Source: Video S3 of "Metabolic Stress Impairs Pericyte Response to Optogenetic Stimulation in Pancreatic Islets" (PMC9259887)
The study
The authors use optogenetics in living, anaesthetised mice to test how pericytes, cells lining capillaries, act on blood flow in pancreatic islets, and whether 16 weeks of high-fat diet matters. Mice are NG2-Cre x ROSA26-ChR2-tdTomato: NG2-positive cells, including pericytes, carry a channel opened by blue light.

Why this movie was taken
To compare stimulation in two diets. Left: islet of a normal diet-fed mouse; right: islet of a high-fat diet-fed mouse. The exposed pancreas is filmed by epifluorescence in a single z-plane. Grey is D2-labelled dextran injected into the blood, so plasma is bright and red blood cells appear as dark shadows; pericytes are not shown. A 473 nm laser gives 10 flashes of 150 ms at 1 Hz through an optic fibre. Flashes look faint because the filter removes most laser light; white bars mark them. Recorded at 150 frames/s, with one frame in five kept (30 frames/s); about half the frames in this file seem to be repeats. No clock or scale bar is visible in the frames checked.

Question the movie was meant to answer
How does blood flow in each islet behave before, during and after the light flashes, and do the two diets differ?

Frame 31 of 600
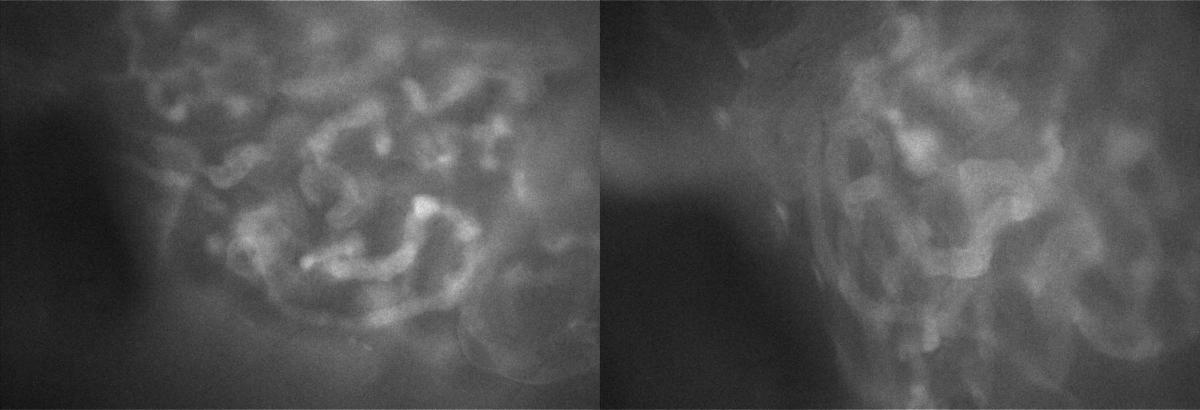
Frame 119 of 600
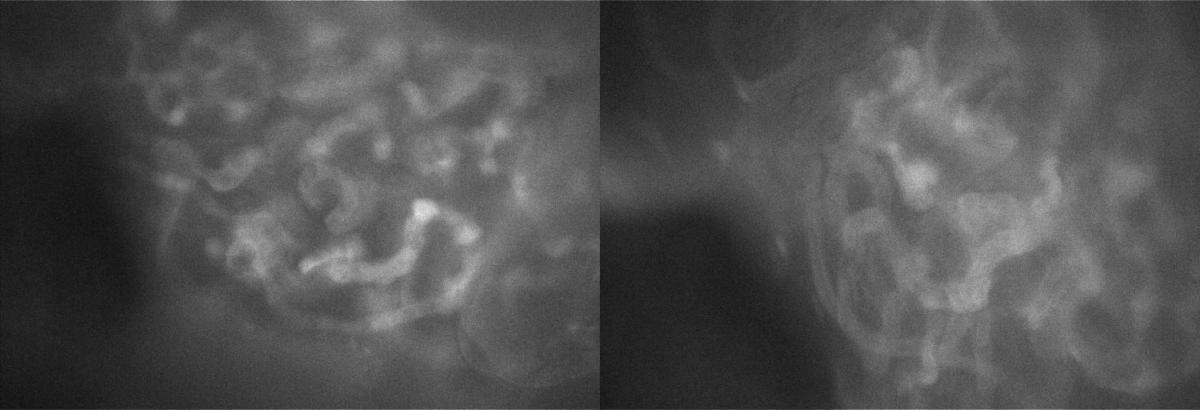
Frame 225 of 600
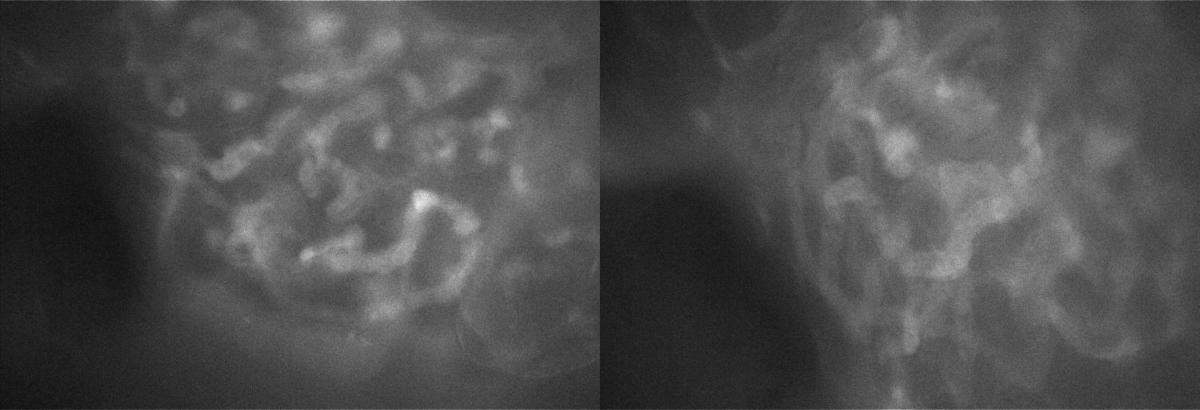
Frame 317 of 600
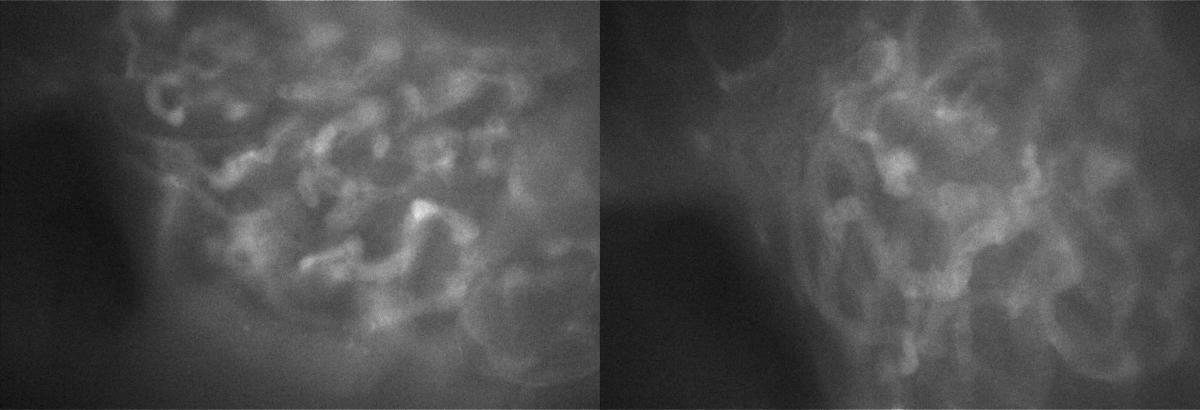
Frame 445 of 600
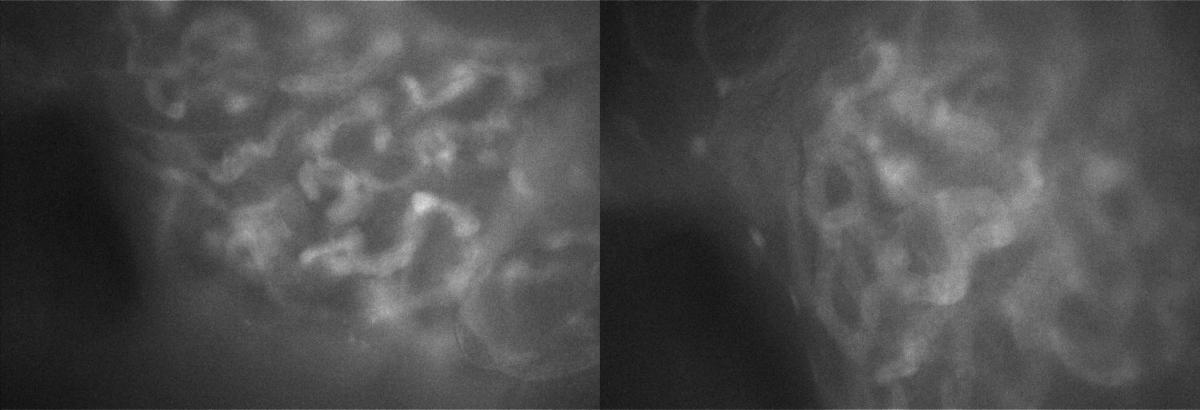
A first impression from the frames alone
Some branches escape the arrest in mid-train and then stop again. Frames: from about 3 s after the first flash, the hooked capillary and a neighbour carry fast cells while the bent capillary barely moves; they slow again by about 6 to 6.5 s, although the flash rate is constant. Inference: one common upstream valve should stop all branches together, so there may be more than one inlet or mural cells with different fatigue and recovery. A transient leak through one inlet could also be steered by red-cell plugs elsewhere.

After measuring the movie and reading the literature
Part of an islet restarts, with flow reversals
In one light-pulse train in one mouse islet, one connected group of capillaries restarted for about three seconds while another group stayed almost still, and then three of its four measured links ran backwards.

This rests on one pulse train in one normal-diet islet; no repeat train exists, so cause cannot be tested. What happened is clear. File timing is sound, and after breathing was corrected the kymographs resolve red-cell streaks.

The hooked capillary falls from about 20 px/frame to 1, jumps during flash 4 (frames 207-210), averages 15 in frames 212-266 and is back to 2 by frames 318-391. The link, feeder and right-hand branches restart with it: 4 of 4 branches of this group with resolved speed. The bent capillary and the lower vessel in series with it do not (0 of 2, one independent path). The first reader's observation is confirmed.

Signed speeds add a new feature. In the escape blood diverges from a junction beside the hook, as before stimulation. Late in the train 3 of the 4 branches run backwards at 2-4 px/frame while the hook still drains slowly forwards. Those speeds are too low to be a sampling artefact, and the correlation peaks exceed those of randomly paired frames.

The best reading is that more than one input supplies this islet, and that drive at one returned while the other path stayed at high resistance. One common valve with a locally locked bent path remains possible. Mural-cell fatigue, a cleared plug or pressure diverted from neighbouring tissue could each restore drive. Several measurements do not help my reading: widths show no reopening, the feeder by the junction narrows during and after the escape, and only 2 of 8 flashes gave a large step. Weaker light on the restarting branches is not supported, since the flash signal is higher there, though it is not a true light dose.

It recurs in 0 of 2 other stimulated islets. The high-fat frame mask, even with added noise, would still have shown an escape of this size. Some vessels at the edges of Video 2 and one small high-fat patch do fluctuate in mid-train, measured by activity only.

The paper's Figure 3 gives flat group means during the train. Figure S3, which I opened, shows means climbing in mid-train with shorter or weaker pulses, so recovery under stimulation is partly in the paper as an average. Branch escape and reversal are not reported in the passages or figures I read. The nearest paper, on brain pericytes, notes capillaries that stall and occasionally speed up. What is left as new is a connected group restarting together with reversals in an islet, seen once.

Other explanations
1. Aliasing or overlying vessel. For: 30 frames/s, fast hook baseline. Against: link, feeder and right move at 2-6 px/frame with continuous streaks, narrow intervals and signals above the shuffled level. 0.03.

2. Breathing, focus or registration. For: shifts to 13 px. Against: periodic throughout; bent, same registration, does not change. 0.02.

3. Whole-animal pressure pulse. For: simultaneous rise. Against: bent 0 to 0, lower 2 to 0. A pulse reaching only the less-constricted path is not excluded. 0.1.

4. A plug clearing at one input. For: onset within about 3 frames; restarting vessels brighten (hook 119 to 128, neighbour 105 to 115), as with cell-poor blood. Against: gradual slowing, and two later surges. Brightening persists late (hook 132), so it does not mark the escape alone. 0.3.

5. Contraction elsewhere diverting pressure. For: onset during flash 4, surges after 9 and 10; lower slows further. Against: hook steps at flashes 3-10 were 0, 9, 2, 0, -2, 1, 2, 8; only 2 of 8 are large. 0.2.

6. One common valve, with the bent path locked locally by constriction or a plug. For: it explains both groups with one input. Against: late reversal needs pressure from another side, which could be venous or exocrine links. 0.25.

7. Less laser light on the restarting group. For: marginal doses give mean mid-train recovery. Against: flash signal is higher there (with its caveat). 0.07.

Several can act together, so these do not sum to 1.

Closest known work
NEAREST: PMC7201096 (opened by passages): ChR2 in brain pericytes cuts RBC velocity by about 42%; flow in some capillaries stalls and 'occasionally speeds up, possibly due to backlogged pressure'. Same: unequal capillaries under steady pericyte stimulation. Left as new: an islet, a connected group of branches restarting together, and direction switching, in one event.

PMC9259887 (source, opened): mean slowing; mean mid-train recovery with weaker light (Figure S3).

PMC10378168 (passages) and PMC8142941 (passages): regional arteriolar supply, two-way islet-exocrine flow, mixed directions; no switching of a vessel during stimulation in the passages read.

PMC7843926 (passages): islet feeding arterioles respond more than capillaries; 15-20% of the capillary network shows vasomotion; slices.

PMC13345136 (passages): depolarisation of ensheathing pericytes spreads to neighbouring branches in isolated retina; no escape.

PMC9547063 (abstract opening only): flow steal after brain pericyte loss. PMC7306122 not available.

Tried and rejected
Frame-difference activity confounds speed with red-cell contrast, so signed speed replaced it in the main islet. Flash-locking: only 2 of 8 flashes gave large steps, so not claimed. Width at half height: no clear opening; feeder narrowing runs against a simple reopening at that spot. Light-dose explanation: flash signal is higher, not lower, on the restarting group. The vessel first named inlet carries cells out to the left and is treated as an outlet. The upper vessel gave no reliable speed. First registration script failed and was rewritten. Signed speeds in the HFD islet and Video 2 were not measured.

